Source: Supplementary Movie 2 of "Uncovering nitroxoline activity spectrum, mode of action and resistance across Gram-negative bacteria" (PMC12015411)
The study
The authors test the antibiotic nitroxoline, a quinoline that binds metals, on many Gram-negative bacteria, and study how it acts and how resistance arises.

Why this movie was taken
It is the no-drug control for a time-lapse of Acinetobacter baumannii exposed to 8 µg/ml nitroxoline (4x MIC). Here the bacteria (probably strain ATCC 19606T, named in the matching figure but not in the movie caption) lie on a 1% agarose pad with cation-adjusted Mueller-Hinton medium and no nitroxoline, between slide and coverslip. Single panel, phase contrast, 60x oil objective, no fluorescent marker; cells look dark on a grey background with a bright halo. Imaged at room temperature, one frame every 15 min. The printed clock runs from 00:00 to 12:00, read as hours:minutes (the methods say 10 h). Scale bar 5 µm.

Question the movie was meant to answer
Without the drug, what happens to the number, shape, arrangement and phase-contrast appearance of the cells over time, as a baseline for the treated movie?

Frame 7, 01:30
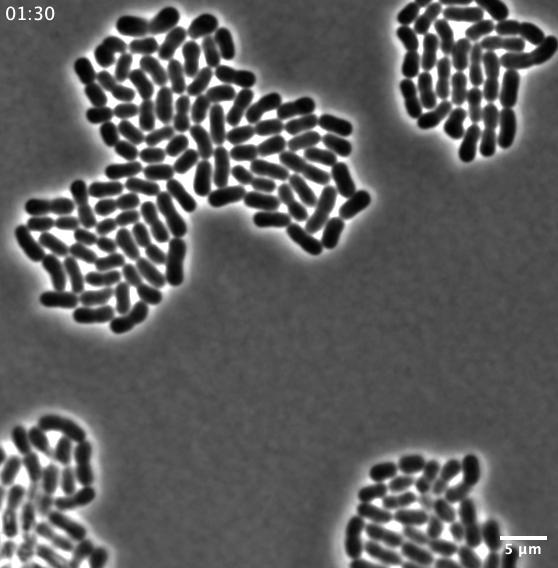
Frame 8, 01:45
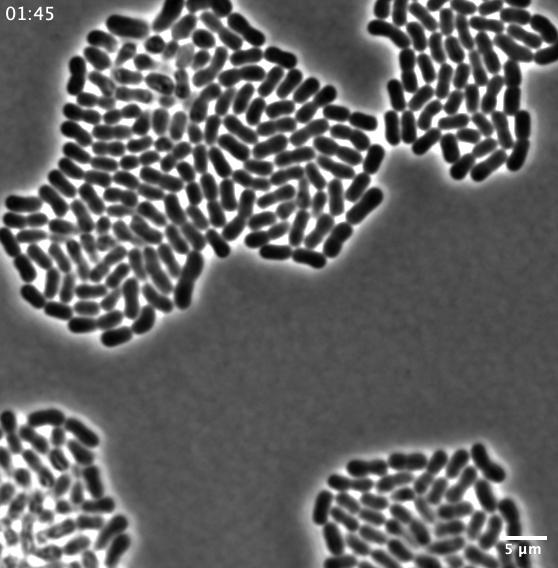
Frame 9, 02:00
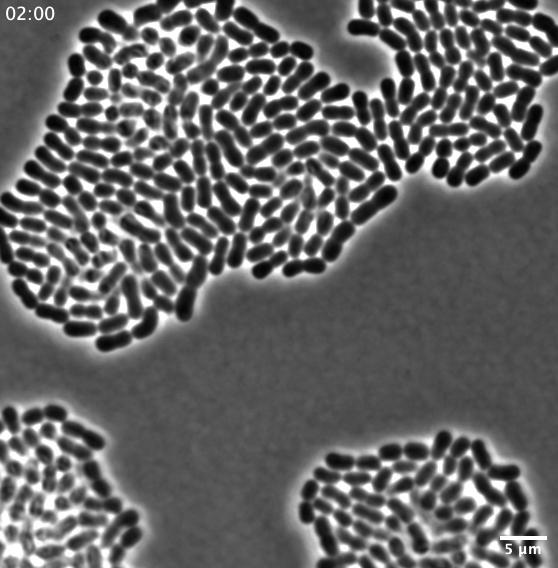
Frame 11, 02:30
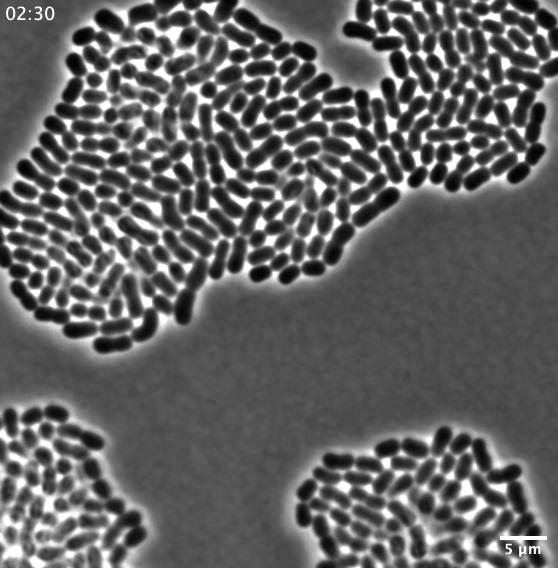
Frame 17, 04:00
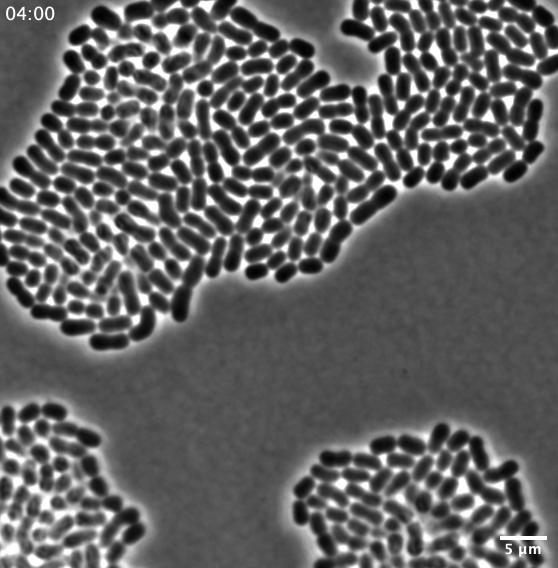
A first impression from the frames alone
Fast growth gives way to near-simultaneous arrest across the field, with septa left unfinished. Frames: cells double in about 30 min early on. Flat margin rods lengthen less by 02:00 and almost stop by 02:15-02:30, in fused and separate colonies alike, although much agar stays empty. Many waists remain to 12:00. Established: A. baumannii needs oxygen, and orderly entry into stationary phase usually lets septa finish. Inference: the arrest follows a shared change in the environment rather than local crowding. Oxygen loss under glass fits, but cooling, light damage and growth elsewhere on the pad are not separated. The fast growth also fits poorly with constant room temperature, so a warm pad that cools is a real alternative. Arrest this early limits the control's value for the later treated movie.

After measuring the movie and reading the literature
Control bacteria stop together, freezing half-finished cell divisions
In the one drug-free control field supplied, Acinetobacter colonies double about every half hour and then all stop within about 30 minutes, and none of 44 half-pinched cells that could be followed was seen to separate in the next nine and a half hours; loss of oxygen in the sealed slide is the likely but untested cause.

What is seen and what is not: the arrest and the unfinished divisions are seen in one field of one movie. The cause is untested. It needs an oxygen sensor, re-aeration, a temperature log and a second untreated field, none available here.

The untreated bacteria grow fast, then stop. Colony area rises about 1.4-fold per frame until 01:45, a doubling of roughly half an hour; the next increases are 13%, 2% and 0.1%. Cell area agrees, with about 3% further gain to 04:00. Background is constant and frames are not repeats.

The stop is nearly shared. Between 02:00 and 02:15 expansion is 1-2% per frame in most regions but 6% in a separate, edge-cut colony, which stops about one frame later. In the large colony, margin and interior slow at the same rate, so local crowding or food loss is a poor explanation.

Division also stops. Of 44 waisted cells followed from 02:30, none separates by 12:00; 43 remain single and one merges with a neighbour. Of 52 followed from 02:00, three separate in the next frame. Before arrest the same test scores 22 of 50 as splitting in one frame. Pictures of those 22 show real separations but also doubtful matches, so the figure is an upper one. Without any shape filter, 11 of 236 tracked objects become two or more; all are irregular and look mainly like touching neighbours coming apart. In 16 of 26 deeply waisted cells the waist later becomes shallower, in 3 deeper, and cells shorten; a contrast change weakens that part.

The likely cause lies in the Methods: the slides were sealed with Valap. A. baumannii is described as strictly aerobic, and sealed pads are known to risk oxygen loss. A hand estimate with assumed pad thickness and yield says the cells need several times the oxygen beneath them. Against this, another strain grows normally at 1% oxygen, so depletion must be nearly complete.

Cooling fits poorly with steady growth followed by 9.5 h at zero, but a stage that lost heat is not excluded. E. coli slows early yet nearly doubles its area from 02:15 to 08:45; it carries drug, so the comparison is weak. A pad-wide waste product is also possible.

The parts of the paper read do not mention the arrest. Figure 1f shows treated cells only, and the shaken untreated culture rises to 24 h. The control therefore grows for only about two clock hours, before the 4.5 h lysis the paper highlights. Oxygen-limited pads are a known hazard; the frozen constrictions are what is left as new.

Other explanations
1. Cooling from 37 C to room temperature (about 10%). For: a 31 min doubling is surprisingly fast for room temperature, and E. coli expansion also slows early (18% to about 3% per frame). Against: a thin slide should cool in minutes (inference), yet growth was steady for 1.75 h; cooling should slow growth, not hold it at zero for 9.5 h. A warm stage that was switched off, or a wrong frame interval, is not excluded.
2. Acid, ammonia or another pad-wide product or signal (about 10%). Would share the synchrony; not excluded. Low cell density per pad volume makes it less likely (inference).
3. Crowding, pressure or local nutrient loss (about 5%). Against: margins stop with interiors, agar stays empty, separate colonies stop nearly together. For: BR's one-frame lag leaves room for a small local effect.
4. Light damage (about 3%). Against: sparse phase imaging, and E. coli kept growing at the same printed interval.
5. Movie artefact (about 2% for the arrest). Frames differ and drift. The clock (12 h) disagrees with Methods (10 h), so absolute times are uncertain.

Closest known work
Nearest opened: PMC3073907, a mycobacterial agar-pad method stating that oxygen gradually declines in sealed pads and growth of aerobic cells may be affected. Same proposed cause. Left as new: a timed, near-synchronous arrest in A. baumannii, with constrictions left unfinished (0 of 44 split).
PMC13543884 (opened): B. subtilis protocol listing adequate oxygen as a requirement; general advice.
PMC6204731 (opened): A. baumannii ATCC 17978 grows equally at 1% O2 and normoxia; speaks against mild hypoxia as the cause.
PMC9083411 (opened): calls A. baumannii strictly aerobic.
PMC10973877 (opened): multipad agarose test; nothing relevant on oxygen.
PMC9765026 and PMC8545086 (abstracts only): septation defects from PBP1A loss in A. baumannii; genetic, not environmental.
Ten title/abstract searches found no report of A. baumannii constrictions freezing on a sealed pad; that is weak evidence of absence.

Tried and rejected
A dark-pixel closed mask gave unstable areas and was replaced. A first waist tracker gave 34/34 unsplit, not trusted without a positive control; viewing that control showed doubtful matches among the 22 scored splits, so 22/50 is given as an upper figure. Some affine fits before f9 are unreliable (topR -0.049 at f7-8, BL -0.198 at f8-9) and are not used. Treated isolated cells gain about 10% median area from f10 to f49 (1.132 to 1.252 relative to f2), but debris, shape and focus make this unusable as proof of growth. The worry that the object-count rise hides real divisions was tested without a shape filter: 11 of 236 objects resolve into more, none of them convex.

